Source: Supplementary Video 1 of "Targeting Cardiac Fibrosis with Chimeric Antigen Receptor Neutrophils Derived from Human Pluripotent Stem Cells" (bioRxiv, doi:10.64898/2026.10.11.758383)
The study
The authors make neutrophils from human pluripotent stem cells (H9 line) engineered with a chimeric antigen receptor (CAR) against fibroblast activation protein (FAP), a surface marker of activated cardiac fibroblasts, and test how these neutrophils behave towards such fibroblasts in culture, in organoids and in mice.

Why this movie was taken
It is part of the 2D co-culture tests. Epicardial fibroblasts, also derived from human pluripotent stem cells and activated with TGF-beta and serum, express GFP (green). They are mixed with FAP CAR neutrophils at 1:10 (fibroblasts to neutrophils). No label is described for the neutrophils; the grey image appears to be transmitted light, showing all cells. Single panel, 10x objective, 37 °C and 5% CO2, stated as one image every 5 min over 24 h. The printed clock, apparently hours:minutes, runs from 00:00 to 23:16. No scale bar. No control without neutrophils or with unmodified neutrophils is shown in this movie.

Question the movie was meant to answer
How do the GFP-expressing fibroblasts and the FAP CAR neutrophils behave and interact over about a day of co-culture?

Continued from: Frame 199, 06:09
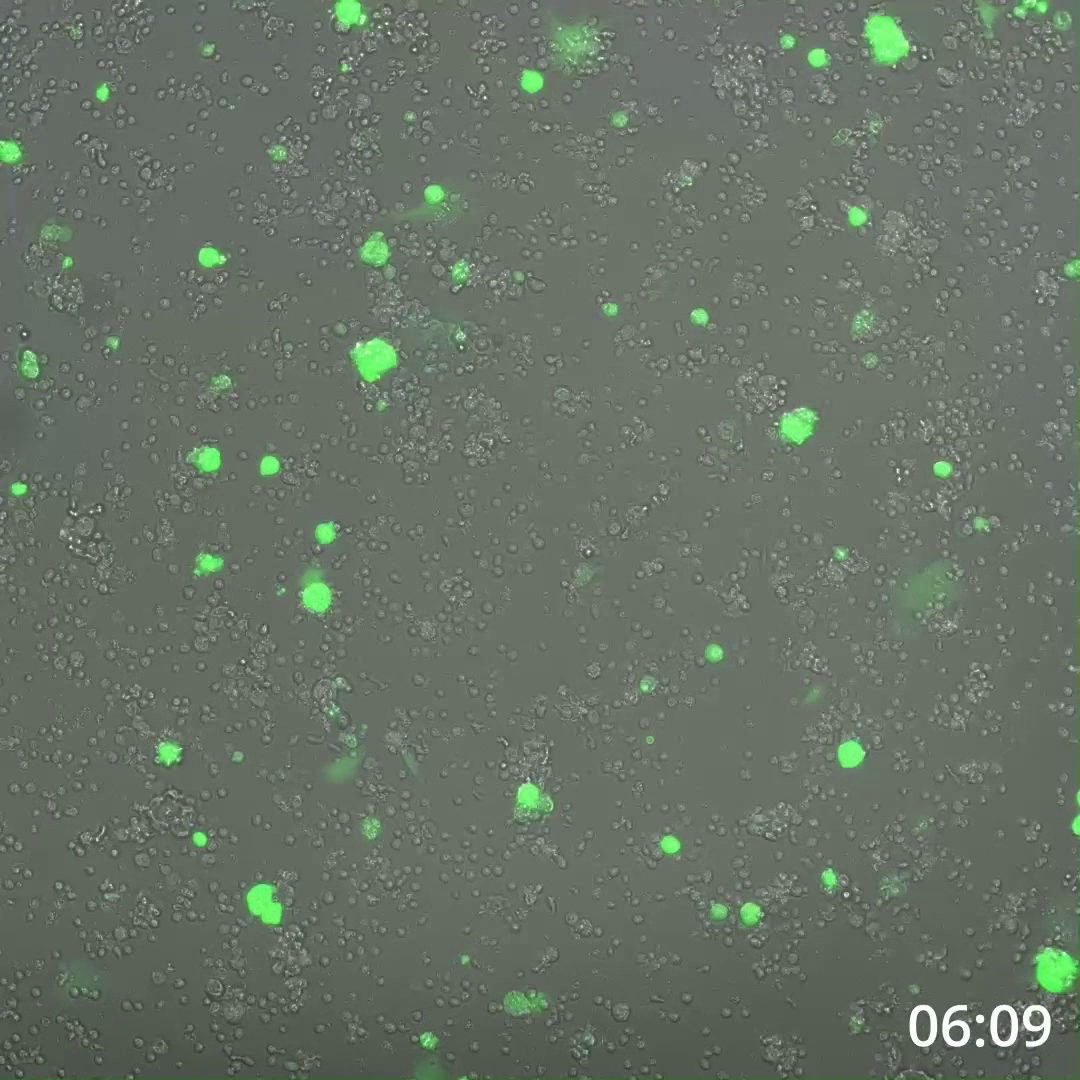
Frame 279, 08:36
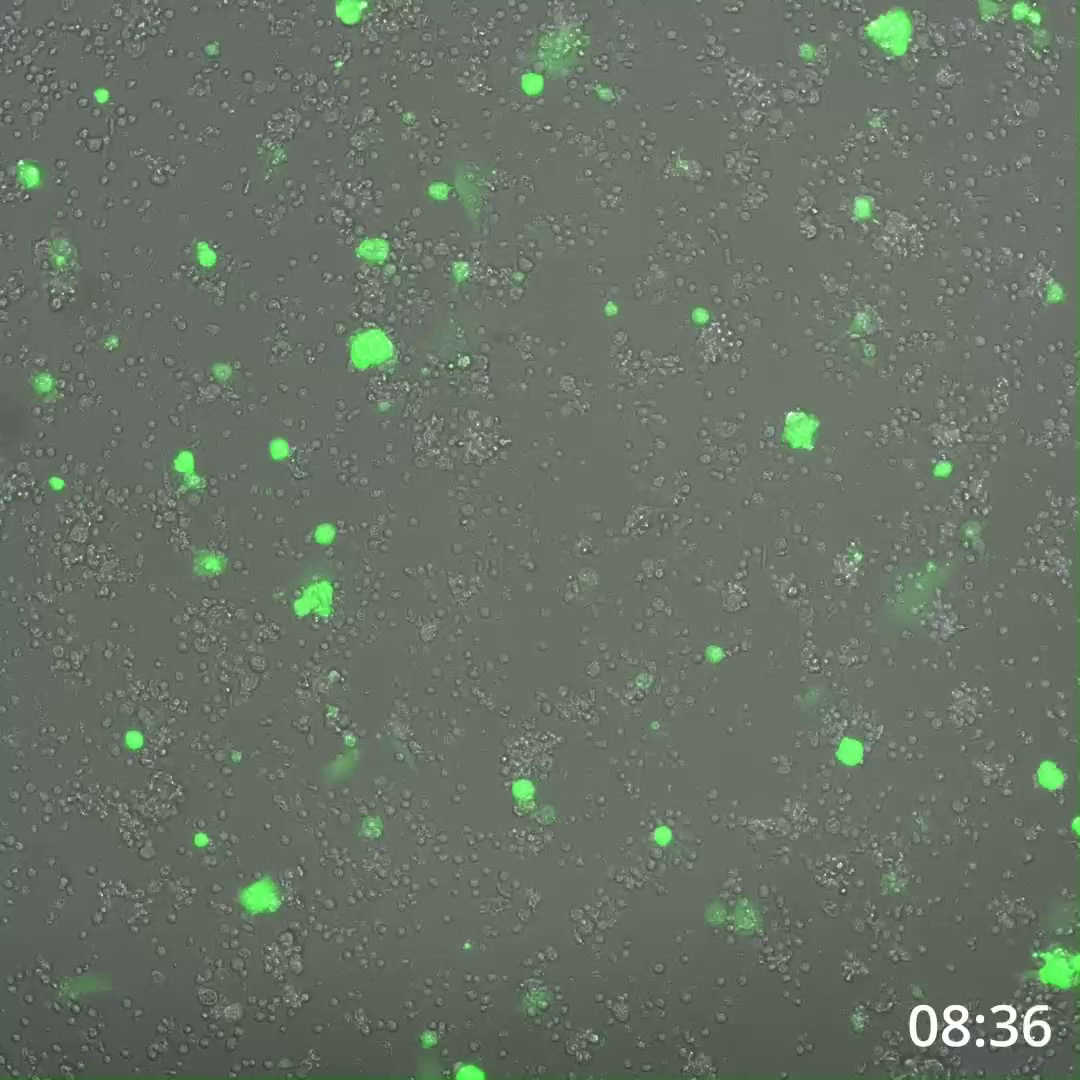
A few fibroblasts are now almost certainly attached and alive. The broad, faint bodies persist for more than two hours and keep changing: one swings from lying sideways to upright beside its round neighbour, another becomes tapered, and a third sharpens into a short spindle. A dead fluorescent ghost should not remodel like this, so slow integrin- and actin-driven spreading fits better. A bright pair dims by 06:34 while its outline broadens by about a third and its total GFP then holds, so it is probably flattening too, with small cells over it.

The cell that retracted at about 04:50 stays compact and bright for three hours, then at 08:03–08:10 becomes a translucent sphere and loses its GFP, leaving a granular body while the cell touching it stays bright. Retraction may therefore have been an early step of dying. Another bright cell goes by about 08:00, with a pale granular body slightly displaced.

One clump separates by 06:55 into a compact bright cell and a dim granular partner, which stay together while changing orientation. Small-cell groups, probably neutrophils, look larger, and the small cells rearrange much less between images than in the first hour, so their crawling is slowing. Several groups abut fibroblasts that remain bright, so contact alone still does not predict death.

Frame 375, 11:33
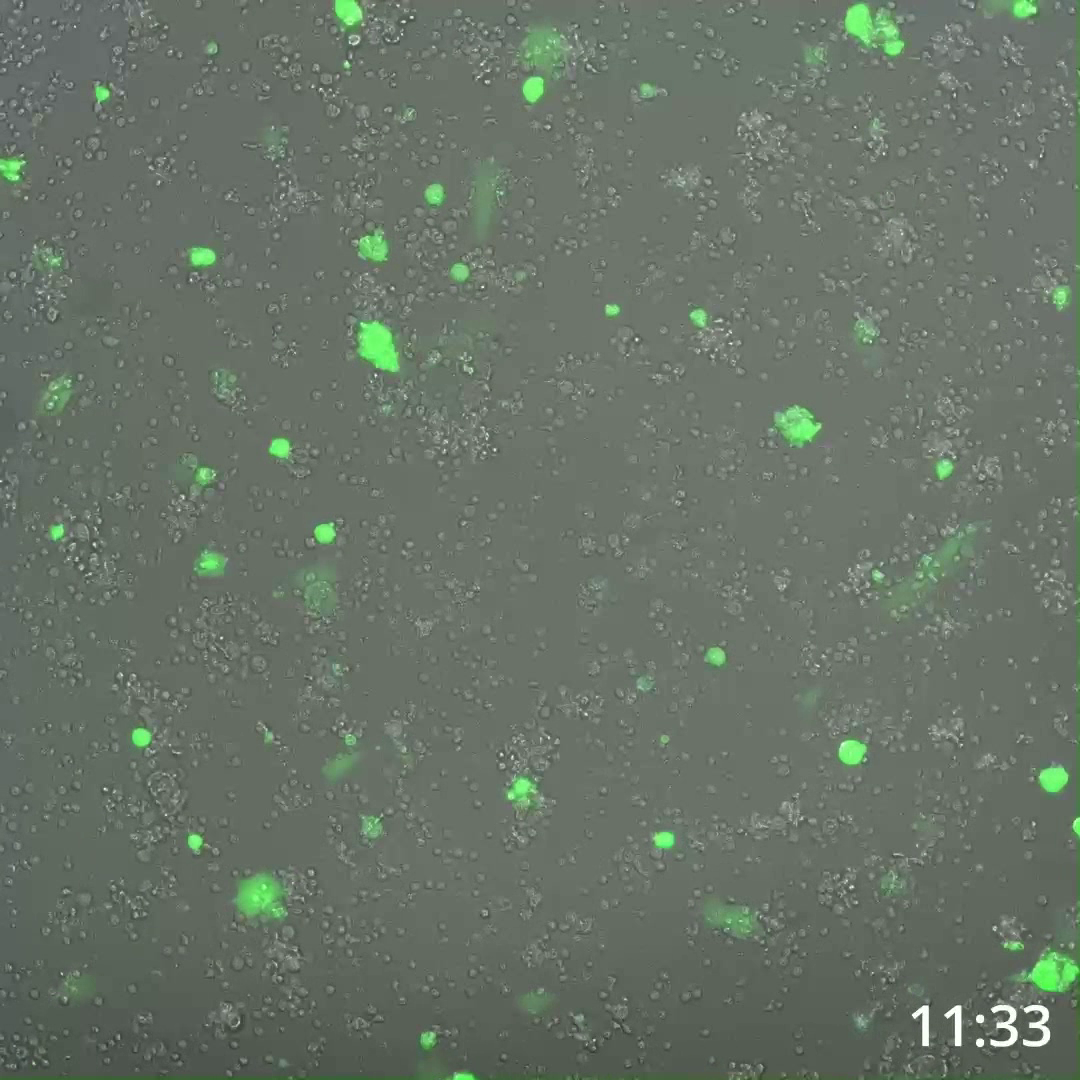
Fibroblasts are now taking clearly different paths, some spreading while others lose GFP. One broad, faint body draws out by 09:35 into a long, narrow spindle that lasts to 11:33, another lengthens into a strap, and the flattened pair ends as one elongated body. A large bright clump near the field's lower part also settles outward after 08:45, its edge blurring and widening without loss of total GFP. Integrin adhesion and stress fibres probably drive this despite small cells lying over and beside them.

Other losses are slower than the early abrupt deaths. A very large, bright fibroblast, with small cells around its edge for hours, turns lobed, rounds up by 09:06, then fades through 09:35 to a granular sphere that persists. A bright cell touching a granular partner fades between 10:04 and 11:04, while the partner keeps its signal. A third swells into a translucent sphere at about 11:05 and has nearly faded a quarter of an hour later. Water entry and gradual GFP escape through a failing membrane fit these; what damaged it is not shown.

The largest clump becomes elongated and jagged after 10:35, and another opens into lobes with unlabelled granular cells between them. Neutrophil infiltration or internal rearrangement could explain this; CAR dependence remains unresolved.

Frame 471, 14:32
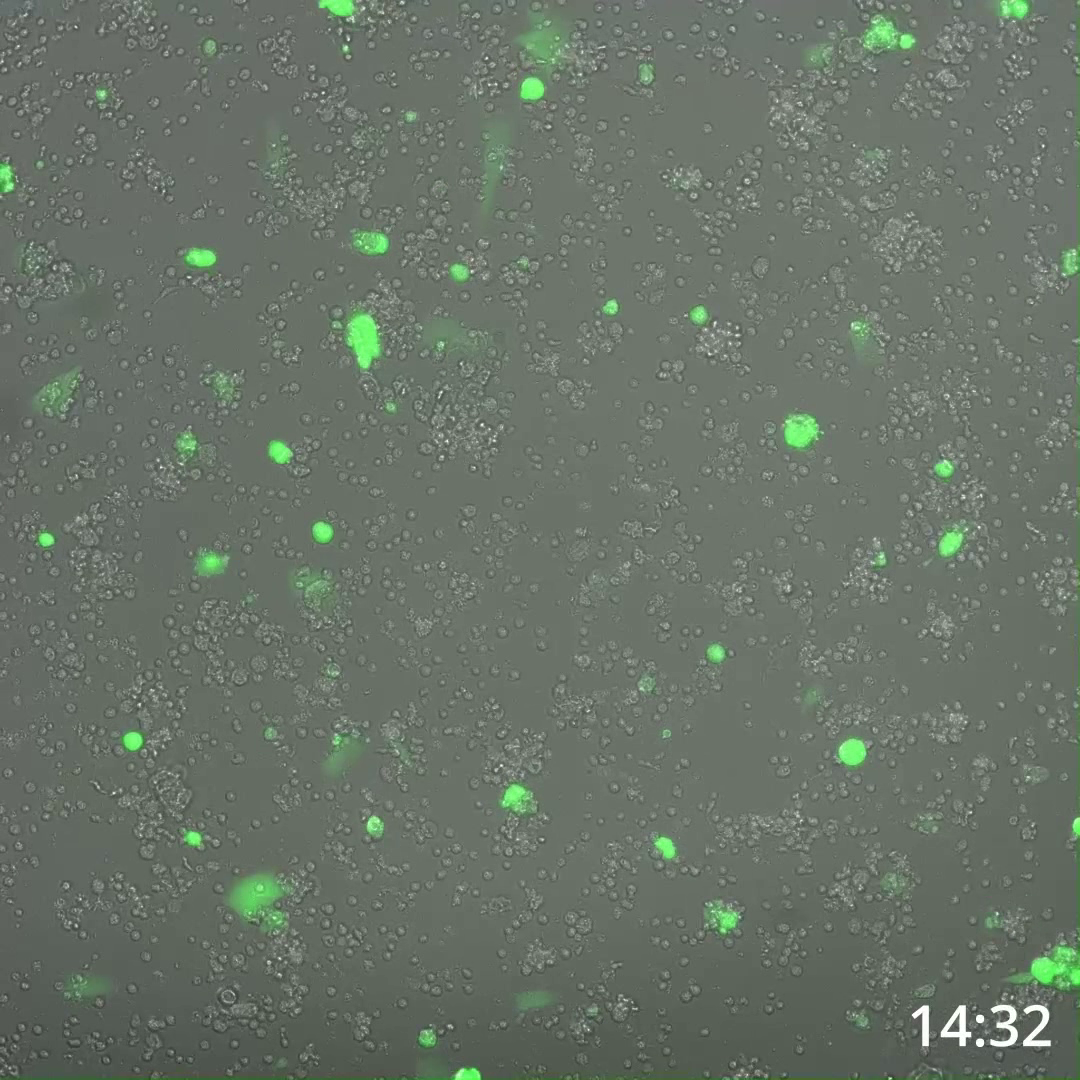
Spread fibroblasts now collapse. The long strap-like cell, extended for hours with small cells lying over it, retracts within about eight minutes before 13:03 into one compact, knobbly, bright body near one end of its former position, against granular small cells. Its total GFP is unchanged, so its membrane held while adhesions released and the cortex contracted. Mitotic rounding is less likely because no daughter pair follows by 14:32. The flattened pair, by then ringed by small cells, gathers similarly into a compact, mottled body between about 13:05 and 13:45. Neutrophil proteases or pulling could have freed them, and such retraction can also begin apoptosis, but intrinsic contraction would look alike.

Others spread further: one spindle becomes a broad wedge, and two diffuse bodies fan out.

Losses continue. A large cell at the field's edge bursts at about 11:50, with a GFP haze and then a pale body; a bright single cell goes at about 14:00, leaving a pale granular body; and a lobed clump abruptly loses much of its signal by 14:32. A small, elongated GFP-positive body that broke from an edge clump wanders for over two hours, then joins a small-cell group and dims. It may be a fibroblast fragment carried by neutrophils, or a neutrophil that took up GFP.

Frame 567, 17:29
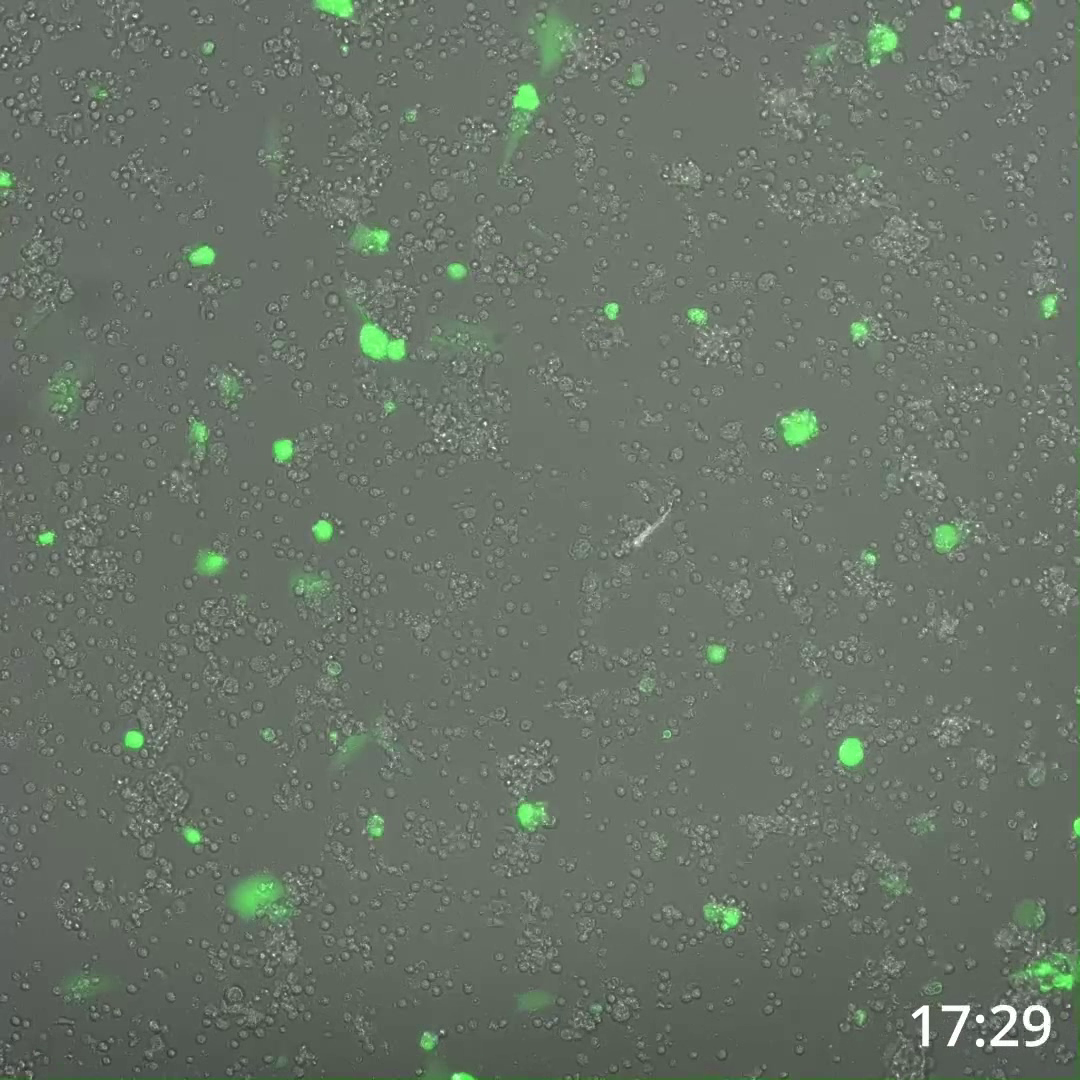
Three fibroblasts fail by swelling and GFP leakage over tens of minutes. The largest clump sheds a bright member at about 15:45; it rounds and pales by 16:30 and is an unlabelled ghost by 16:53. A bright round cell leaves a mixed clump at the field's edge, becomes a larger, translucent sphere by 16:58 and is fainter still at 17:29. The third is the strap-like cell that retracted before 13:03: compact and bright until 16:58, it is round, broader and dimmer by 17:29. Water entering through a damaged membrane would dilute cytosolic GFP while it leaks out. For the retracted cell, shrinkage followed hours later by membrane failure resembles apoptosis passing into secondary necrosis (PMC12697764), though no caspase is reported here.

Another fan-shaped fibroblast, with a small-cell group against it, draws in to a compact bright body between about 16:15 and 16:45. Two bright single cells are lost, one at about 14:40 and one by 16:00, both leaving granular material among small cells. One round cell puts out a fluorescent ball on a thin tether at about 15:00, then draws most of it back.

The largest clump shortens after 16:00 into two rounded lobes, and the mixed clump becomes jagged around unlabelled cells, perhaps infiltrating neutrophils. Many bright survivors hardly move, suggesting firmer anchorage.

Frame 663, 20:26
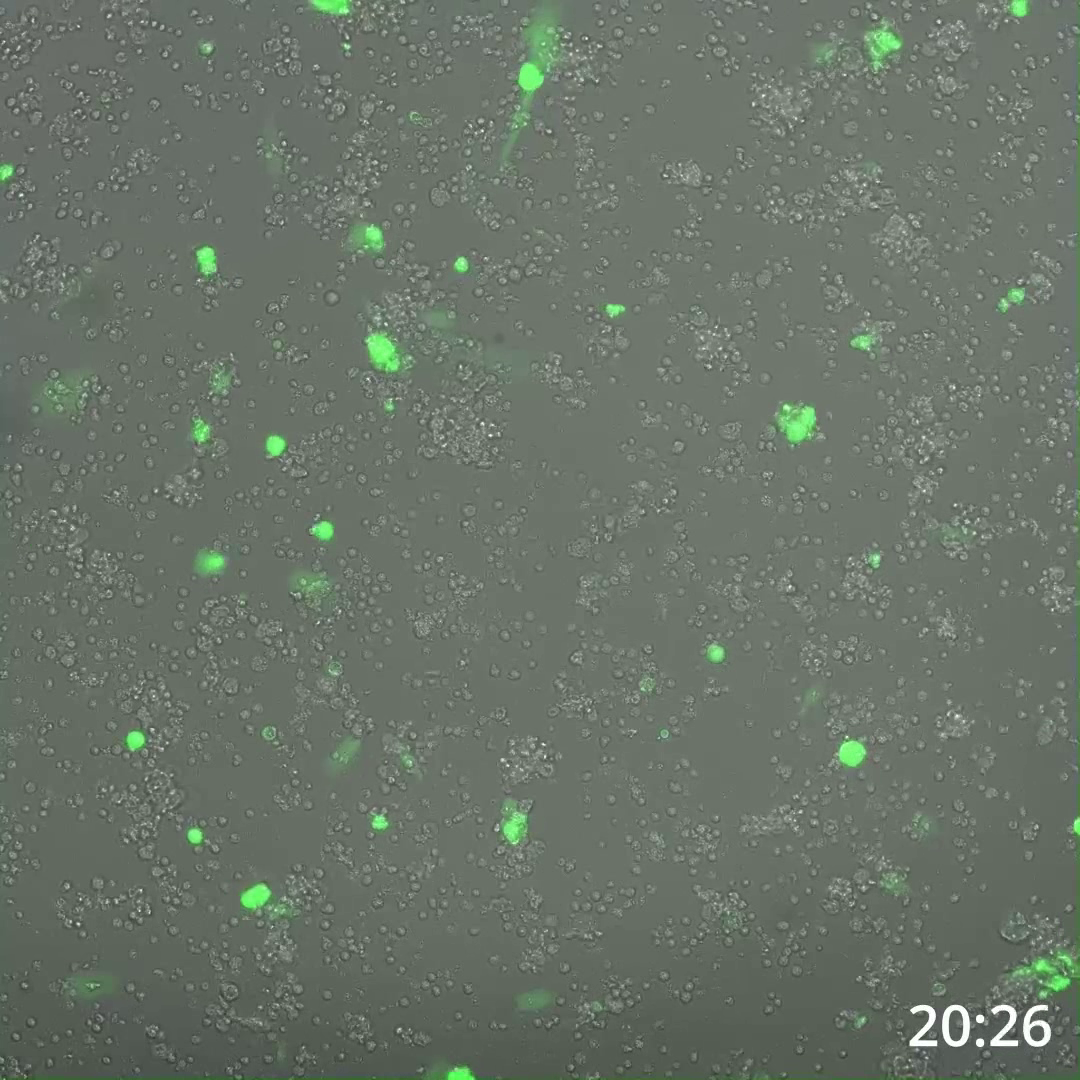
Cells that had retracted hours earlier now complete their death. The former strap-like cell turns into a blurred, dim patch by 17:58 and a faint granular remnant thereafter, about four and a half hours after it contracted. The gathered pair follows after a similar delay: one member is a pale round ghost by about 17:52, and the other dims between 17:58 and 18:29, leaving weakly mottled material among clustered small cells. The translucent sphere at the field's edge also ends almost without GFP. Remnants stay near their places, so detachment is unlikely; what damaged these cells remains unknown.

Faster losses continue. A bright cell beside a granular small-cell group goes at about 18:57 and leaves a pale round body, and another goes by about 20:12 without a clear remnant.

The broad, diffuse body beside a large small-cell group abruptly gathers between 18:55 and 18:58, becomes densely knobbly over the next twenty minutes, then smooth and compact, retaining bright GFP. Adhesion release, contraction and blebbing explain this better than focus. The largest clump's two lobes merge, again suggesting contraction. Several small cells become lobed or fragmented, perhaps by blebbing or apoptosis. A large bright fibroblast hardly changes despite neighbouring small cells, so vulnerability remains uneven.

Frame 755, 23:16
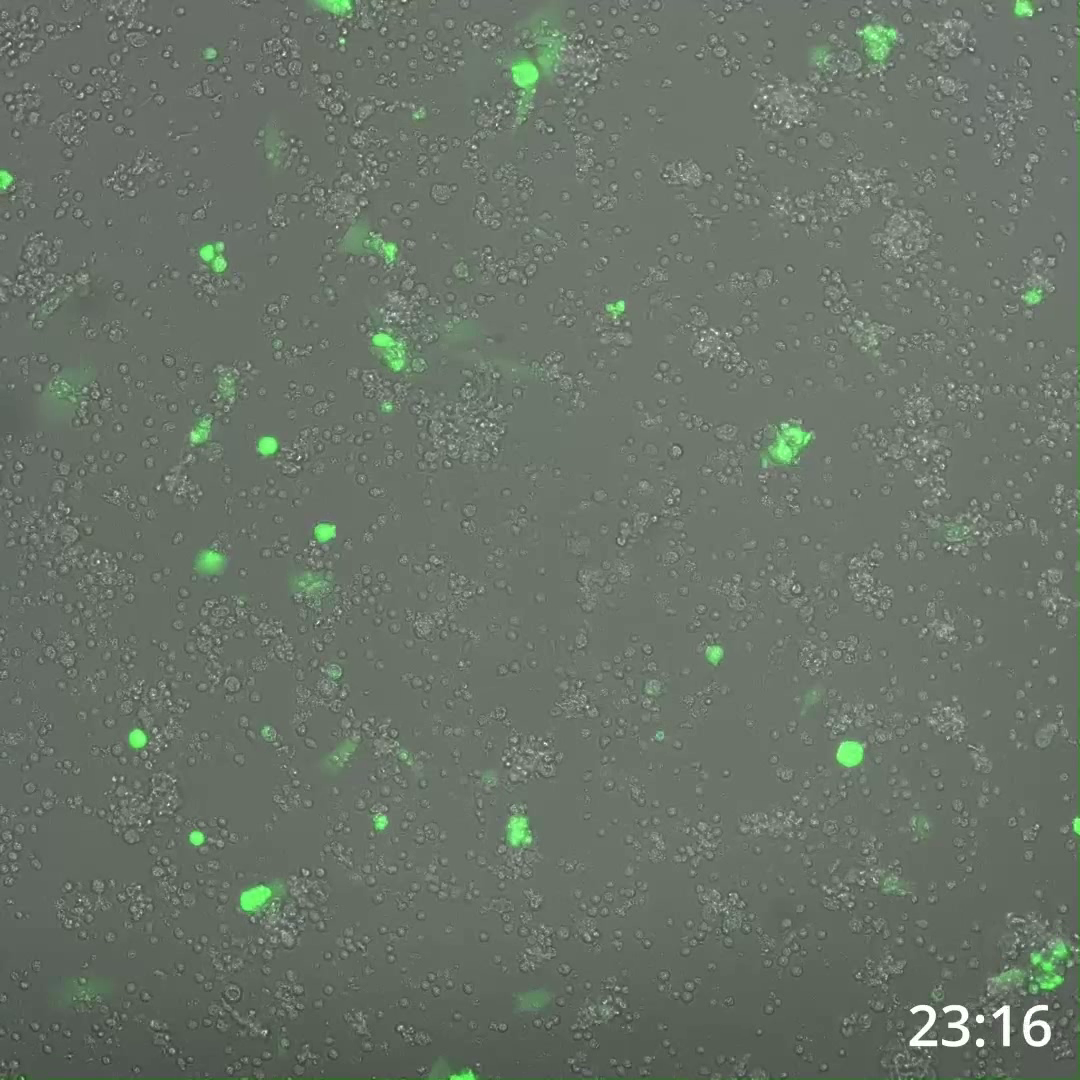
Fibroblast loss continues to the end, but a resistant minority survives. The fan-shaped cell that drew in at about 16:30, with a granular small-cell group against it throughout, dims from 20:26 to about 20:55 and leaves almost unlabelled material. Another shrinks and turns from round to dumbbell-shaped by 20:51, keeps its GFP for two more hours, then loses it between 22:51 and 23:16, leaving a pale granular body about where it was. Blebbing followed later by membrane failure would fit both apoptosis with secondary necrosis and other prolonged injury. The clump beside the large granular group loses signal from one part in that same interval, perhaps through a member lysing or neutrophils covering it.

A two-lobed body opens into three rounded, still fluorescent parts by about 21:35; it had long switched between round and lobed, so loosening of a small cell cluster is likelier than fragmentation. The long spindle lying under a bright round cell shortens after 21:51, probably by adhesion release and contraction. The body that gathered at 18:58 is still bright, as is the large round fibroblast, and several spread cells persist.

The small cells now rearrange little between images. Over the day, GFP-positive fibroblasts clearly decline amid neutrophils, but contact does not predict death, and without controls the CAR's contribution remains unresolved.

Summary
Activated fibroblasts normally grip a substrate through integrins and pull with actomyosin, while neutrophils crawl and, if a CAR engages its antigen, should bind and kill. At 00:00 the GFP-expressing fibroblasts are rounded among small cells, presumably neutrophils, mostly scattered but partly grouped. Fibroblast lysis starts within minutes: single cells lose GFP in about four minutes and usually leave a pale body in place, most clearly at 00:30–00:34 and 00:53–01:01. Bright GFP-positive objects fall from about 104 to 59 by 01:49 and 26 by 23:16, although clumping, flattening and some detachment contribute. Loose fibroblasts are jostled, and clumps tighten, open and round up. From about 03:00 some fibroblasts flatten, and one forms a long strap. Several spread cells later retract within minutes to about half an hour, stay compact and bright for three to five hours, then swell or fade. Meanwhile the small-cell groups grow, and the small cells rearrange less and less. At the end a minority of fibroblasts remains, some bright, some spread.

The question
The movie answers this partly. Fibroblasts move, contract, sometimes spread, and decline in number; small cells mingle with them and form lasting groups, many against fibroblasts. The decline shows in 00:00, 01:49 and 23:16. Sustained small-cell contact followed by retraction and then GFP loss is visible in the strap-like cell (13:03, then 17:29–18:40), the flattened pair (13:05–13:45, then 17:50–18:30) and a fan-shaped cell (16:15–16:45, then 20:26–20:55). The study's magnified companion movie shows the same order: a flattened cell touched by small cells collapses, blebs and later loses GFP. Yet a large round fibroblast stays bright for the whole movie beside a small-cell group. The result is compatible with neutrophil killing but does not demonstrate it. With unlabelled neutrophils, no death or FAP reporter and no control, it cannot show CAR recognition or separate killing from seeding injury or other stress.

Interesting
First, retraction precedes death. Four spread cells or groups retracted and lost GFP three to five hours later; a fifth retracted at 18:58 and was still bright when the movie ended. Shrinkage and blebbing followed by delayed rupture is the course of apoptosis passing into secondary necrosis (PMC12697764); loss of anchorage through neutrophil proteases could trigger it. The sequence is fairly certain, the mechanism is not. Add a caspase reporter and a membrane-impermeant DNA dye, and inhibit caspases or neutrophil proteases.

Second, losses concentrate at the start: more than half of the net fall in bright objects occurs by 01:49, mostly as abrupt lysis of unattached cells. Fragile newly seeded cells or rapid attack would both do this. Compare fibroblasts alone, unmodified neutrophils and neutrophils added after attachment.

Third, neutrophils appear to stop crawling as their groups grow, and one small GFP-positive body wanders off from a clump at about 11:30 and joins such a group by 14:20. This could be swarming, ageing or death of neutrophils, and uptake or carriage of fibroblast fragments. Slowing is likely, its cause unknown. Label neutrophils, add a viability dye and block LTB4 receptors.

